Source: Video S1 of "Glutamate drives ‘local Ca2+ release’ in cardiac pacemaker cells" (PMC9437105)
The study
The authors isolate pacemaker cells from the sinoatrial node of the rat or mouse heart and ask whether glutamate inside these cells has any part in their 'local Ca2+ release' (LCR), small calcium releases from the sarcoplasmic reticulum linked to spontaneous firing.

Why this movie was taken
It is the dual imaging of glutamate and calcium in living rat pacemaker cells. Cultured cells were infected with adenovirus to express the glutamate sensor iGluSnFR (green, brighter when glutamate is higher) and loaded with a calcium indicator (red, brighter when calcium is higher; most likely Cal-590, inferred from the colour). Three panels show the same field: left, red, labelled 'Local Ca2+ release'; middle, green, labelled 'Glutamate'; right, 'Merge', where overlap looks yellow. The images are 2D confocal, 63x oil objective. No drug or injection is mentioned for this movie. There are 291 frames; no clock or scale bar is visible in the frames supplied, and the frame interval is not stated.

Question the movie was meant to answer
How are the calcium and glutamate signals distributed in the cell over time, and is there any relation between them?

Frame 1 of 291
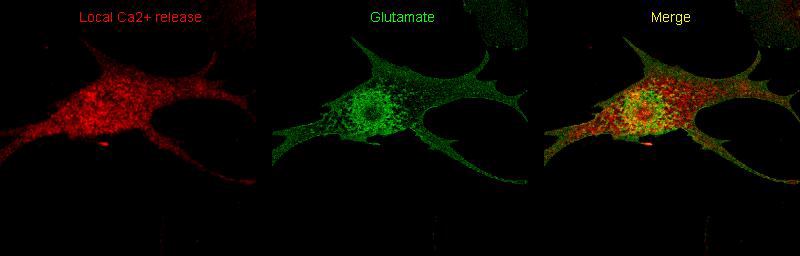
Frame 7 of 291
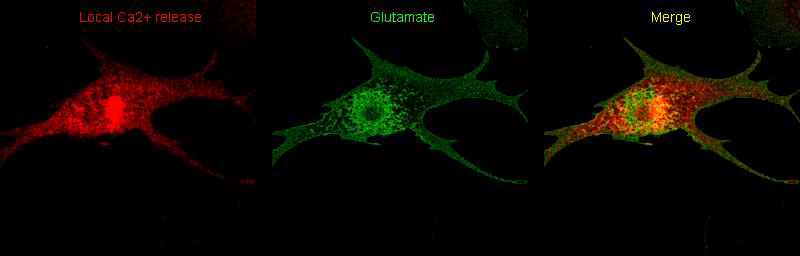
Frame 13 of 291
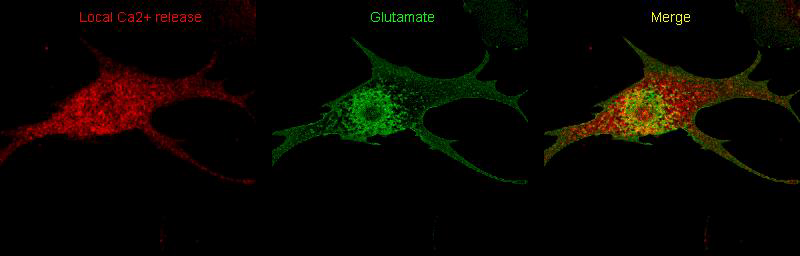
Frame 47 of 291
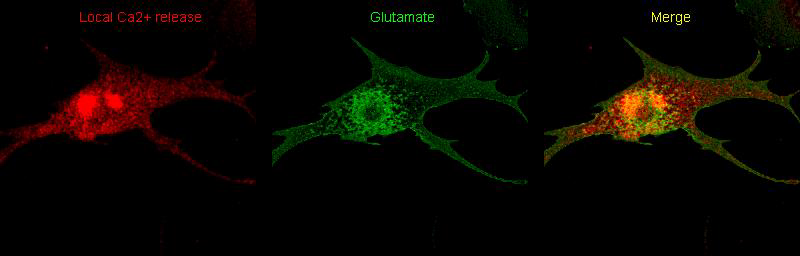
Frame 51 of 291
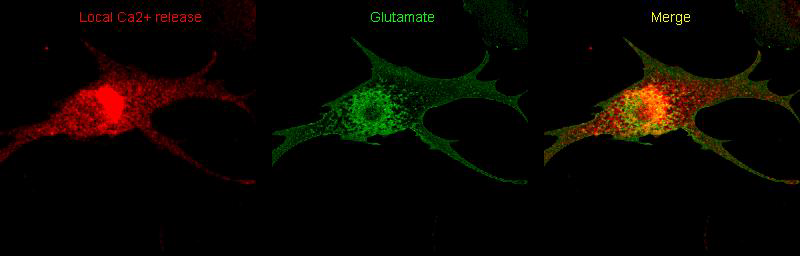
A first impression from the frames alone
The glutamate sensor does not follow even large Ca2+ releases in the same territory. Across the movie the iGluSnFR pattern looks fixed; the earlier measurement gives about 0.2% mean change under active sites while Ca2+ signal roughly doubles, plus about 4% overall fade. The visible link is therefore co-location, and overlap changes come from Ca2+. This limits any claim of glutamate pulses tied to release in this cell. Standard membrane-tethered sensor faces outside or an organelle lumen and may be saturated, so the ring could report where sensor protein is held in ER/Golgi rather than glutamate concentration.

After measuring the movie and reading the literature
Glutamate sensor stays flat while calcium flashes
In the one heart pacemaker cell filmed, the green glutamate sensor keeps a fixed pattern and its average does not change measurably during 78 large calcium flashes in the same places, so the movie shows shared location but not glutamate pulses; why the sensor is flat was not tested.

This is one cell in one compressed movie, and the decisive tests of cause (organelle marker, glutamate-insensitive sensor, calibration, glutamate depletion, raw data) cannot be run. What can be tested is whether the green sensor moves with calcium.

On average it does not. In 78 large calcium events red rises by 69% and green changes by -0.12% (95% interval +/-0.26%). Green is unusually high in 2 of 78 and unusually low in 3 of 78, as chance predicts; the same strict test flags red in 33. The 46 perinuclear events give -0.02%. In eight strong frames where red doubles, green stays between -0.4 and +0.8%. The green picture is not frozen: it has fresh noise in every frame and fades by 4.4%.

The limit matters. A 1% rise added to decoded frames is recovered, but re-encoding removes half or more of an injected change. The claim is 'no mean event-locked change above about 3%', not the first reader's 0.2%; single events are less tightly bounded, at about 1.1% noise before codec loss.

Against this reading, binned data hold a weak correlation with green leading by about four frames, near 3 sd. It is 0.2% in size, stronger away from the nucleus, and absent at the 78 events at that lag. A few rank counts at other lags are above chance and unexplained.

Co-location is real but coarse. Green and event frequency correlate at 0.70 in the cell, because both are perinuclear, but at 0.13 inside the ring. Pearson is 0.81 per frame over the field and 0.36 inside the cell. I could not recompute the printed 0.93.

Why flat is inference. The published display construct has a secretion leader and membrane anchor, so sensor kept in ER or Golgi would face the lumen; a related sensor shows probable ER signal in neurons, the nearest known result. The paper's own estimate of about 4.6 mM cytosolic glutamate would saturate a micromolar-affinity sensor. But the construct is not detailed, the authors report high overlap with a cytoplasmic dye, and truly steady glutamate fits equally.

The paper uses the movie for spatial correlation and, in the text, Figs 1, 2, S1 and the legends of S2-S6, gives no sensor time course. Its causal evidence from added glutamate and EAAT1 knockdown is untouched. New is only the event-by-event check: a modest caution about one line of evidence.

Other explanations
1. Cytosolic glutamate is really steady and acts as a tonic factor, with a valid sensor. For: flat trace, and glutamate injection effects (Fig 2d-k). Against: a working range at millimolar glutamate is not shown. About 20%.
2. Small or brief event-locked changes hidden by compression, 8-bit display or frame rate. For: re-encoding loses half or more. Against: changes of about 3% or more in the mean should survive. About 10% for a real hidden change.
3. Green leads Ca2+ by about 4 frames. For: about 3 sd in bins. Against: absent at the 78 events, stronger away from the nucleus, 0.2% in size. About 5% real biology.
4. Frozen or repeated green picture: rejected by per-frame noise and 4.4% fade.

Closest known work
Nearest: PMC9917459 (opened): in neurons, SnFR-gamma2 signal in intracellular, probably ER, membranes, and the suggestion that much iGluSnFR background is intracellular or occluded sensor. Left as new: only the event-by-event test against Ca2+ release in one pacemaker cell.
PMC9437105 (opened): source; same cell, spatial correlation, no test in time.
PMC10250197 (opened): display construct with secretion leader and PDGFR anchor; saturating activation of earlier variants; no cardiac cells.
PMC9129874 (opened): iGluSnFR on the plasma membrane, bleaching; neurons and HEK cells.
PMC8225718 (opened by word search only, a check, no match for iGluSnFR): pacemaker cells resemble glutamatergic neurons.
PMC4469972, tried from memory as the original iGluSnFR paper: not available. Searches found no re-test of this movie.

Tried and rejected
Drift, misregistration, repeated frames, green saturation. Local green spikes as events: excursions roughly symmetric (-17/+14% at 0.1/99.9 percentile) against red -41/+160%. Whole-cell and neighbouring-cell coupling: not significant. Perinuclear/far green ratio at 7 global Ca2+ peaks: within about 0.3%, sem 0.17%. Lagged coupling: weak in bins, absent at events at -4 and -2 frames; mean values at several other offsets (-8, -6, +2 to +8) failed as missing values at movie edges, and only rank counts are available there: the largest, 7 high of 78 at -8 frames and 6 low of 78 at +4 frames (2 expected), are unexplained but no KS test is significant. The label-region control gave no values.

